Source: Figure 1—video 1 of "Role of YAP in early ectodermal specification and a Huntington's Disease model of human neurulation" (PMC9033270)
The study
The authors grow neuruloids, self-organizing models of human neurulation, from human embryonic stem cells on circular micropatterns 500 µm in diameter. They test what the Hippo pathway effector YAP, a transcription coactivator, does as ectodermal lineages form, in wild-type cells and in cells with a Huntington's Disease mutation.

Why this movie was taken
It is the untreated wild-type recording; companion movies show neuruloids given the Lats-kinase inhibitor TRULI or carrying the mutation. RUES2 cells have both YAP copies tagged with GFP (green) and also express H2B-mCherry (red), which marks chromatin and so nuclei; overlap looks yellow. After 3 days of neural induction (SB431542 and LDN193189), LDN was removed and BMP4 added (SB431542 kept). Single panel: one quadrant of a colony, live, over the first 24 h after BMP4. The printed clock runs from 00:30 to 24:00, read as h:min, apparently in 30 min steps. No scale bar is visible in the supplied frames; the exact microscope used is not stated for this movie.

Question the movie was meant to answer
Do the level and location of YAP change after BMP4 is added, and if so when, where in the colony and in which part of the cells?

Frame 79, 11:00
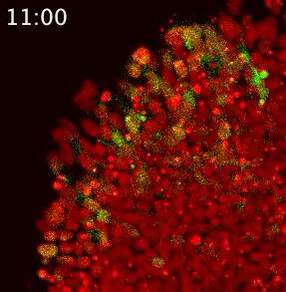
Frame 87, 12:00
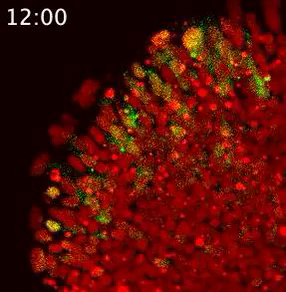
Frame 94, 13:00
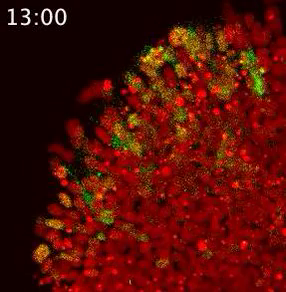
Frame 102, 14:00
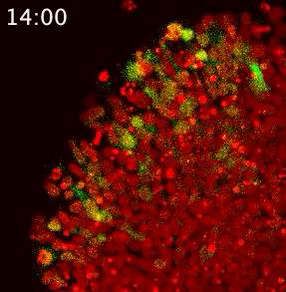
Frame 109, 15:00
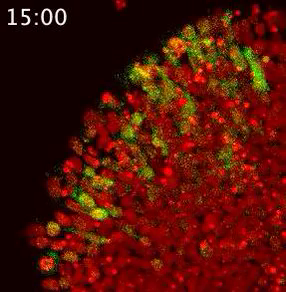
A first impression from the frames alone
YAP rises late and strongly without a visible increase in its nuclear share. The frames show no clear upward trend in outer YAP-GFP from about 02:00 to 10:30, then a climb from about 11:00 to the highest level at 24:00. GFP brightens over H2B and in H2B-poor spaces alike. Established knowledge: loss of Lats activity favours nuclear YAP and slows its degradation, while BMP-SMAD signalling normally begins within about an hour. Inference: a delay of around ten hours with no shift in compartment fits a secondary response, such as new YAP synthesis in cells changing fate or slower turnover, better than a direct switch in localization.

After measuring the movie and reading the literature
YAP builds up late at colony rim
After BMP4 is added, the growth regulator YAP changes little at the rim of one filmed human cell colony for about ten hours and then climbs about 3.5-fold by 24 h in nuclei and in the spaces between them, so the rise is mainly more YAP rather than a lasting move into the nucleus.

First, what is missing. None of the paper's movies lacks BMP4, no RNA or pSMAD time course exists, and I did not track single cells. The cause of the rise is therefore untested here.

What is seen: rim cells show no strong early YAP response to BMP4. In the WT movie, YAP-GFP in the outer band is nearly flat from 2 to 10.5 h, then climbs 3.5-fold by 24 h, in 8 of 8 rim sectors. The bright tail of pixels, above the video's black clip, agrees, and the WT interior stays flat. Departure from baseline is at 11 h, but smooth accelerating curves fit the WT data at least as well as a kink, so this is when the rise becomes visible, not a proven switch. The TRULI and mutant colonies repeat the late climb, 24 of 24 sectors in all. The mutant creeps up earlier, and interior signal also rises in both of these colonies.

Nuclear share is less certain. I found that my first segmentation had dropped bright rim areas, and I replaced it. In WT, signal is added over nuclei (+54) and rings (+36). At matched brightness the ratio does not rise (2.06 early, 1.97 at onset, 1.55 late). Adding back a plausible clip offset turns that fall into a slight rise. So I claim only that no large lasting nuclear shift is seen. Against the reading, the mutant shows a temporary nuclear rise at onset (1.37 to 1.68, then 1.32), and TRULI hints at one.

The authors already report the 24 h rim rise, its BMP4 dependence, more total YAP on blots and persistent phospho-YAP. Their sequencing gives YAP mRNA about 2.9-fold higher in epidermis than in neural ectoderm. These fit new production. TRULI does not bring the colony-wide rise forward, which argues, weakly from one colony, against lost Lats-driven breakdown.

Whether the step is secondary stays open. An immediate production step fits the WT mean poorly at half-lives of 6 h for mRNA and 24 h for protein, and inherited, still-falling YAP does not rescue it. With very long half-lives it fits the 90th percentile about as well. In BMP4-treated pluripotent colonies the SMAD4 response narrows to the edge by about 12 h, so a slowly building direct input is also possible.

So 'accumulation rather than relocation' is well supported, 'secondary rather than direct' is about even. New beyond the source is the within-day timing. Most decisive next: nascent and mature YAP1 RNA with pSMAD1 at 1-12 h, and a no-BMP4 colony filmed for the same day.

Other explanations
1. Direct BMP-SMAD1 transcription (authors' suggestion), about 40% in a gradually building form. For: SMAD1 peaks, BMP4 dependence, epidermal YAP mRNA, edge-restricted SMAD4 response by ~12 h in pluripotent colonies. Against an immediate step: poor fit unless half-lives are about a day or more.
2. Slower YAP breakdown after loss of Lats activity, about 10%. Against: TRULI colony departs at 12.0 h, not before WT at 11.0 h, and the paper says TRULI does not affect total-YAP dynamics. Weak: one colony, unknown scaling, and some TRULI sectors depart at 9.5 h; TRULI also starts brighter (31.7 against 20.9).
3. Relocation alone, under 3%: ring signal rises too (+36 WT), blots rise. A temporary nuclear shift at onset, alongside accumulation, is possible in HD; the red ratio rises with it (1.82 to 1.93), so sharper focus may contribute.
4. Artefact of gain, focus or clip, about 5% for the rise; serious for the ratio.
5. Bright cells gathering at the rim: not excluded for part of the rise; untracked.

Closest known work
PMC9033270 (source, opened in passages and figures), nearest: same rim rise, BMP4 dependence, phospho-YAP, epidermal YAP mRNA. Left as new: within-day timing in three colonies and the nucleus/ring measurement. PMC6398983 (opened in passages): SMAD4 response restricted to the colony edge by ~12 h after BMP4 in pluripotent micropatterns; same geometry, but SMAD and not neural-induced cells. PMC7487786 (opened in passages): BMP4 activates SMAD1/5/8 first at the colony edge and induces early genes such as GATA3; faster response, different cells. PMC10906920 (opened with find): no match for YAP or Hippo. Searches 21, 22, 27-31 returned no other live YAP time course after BMP4 in ectoderm; they match titles and abstracts only.

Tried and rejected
Withdrawn: nuclear values from checks and sector values; the text mask also removed bright rim areas (up to 19,804 px by the last WT image). The earlier claim of near-equal WT increments (+19.4, +17.9) was a product of this; corrected values are +54 and +36. Also withdrawn: 'YAP mRNA only modestly higher' (supp 3 gives log2FC 1.51). Not upheld: a sharp 11 h switch; a real fall in WT nuclear share (vanishes with clip offset). Unresolved against the reading: HD temporary nuclear rise at 10.5-16 h, a TRULI hint, and a WT pixel-ratio bump, 2.27 at 8.5-10.5 h, absent in WT segmentation (1.98 then 1.97). HD interior also doubles, 7.9 to 15.9, and TRULI interior rises 14.3 to 22.5, so the flat-interior control holds only for WT; HD has an abrupt step near 19-19.5 h.

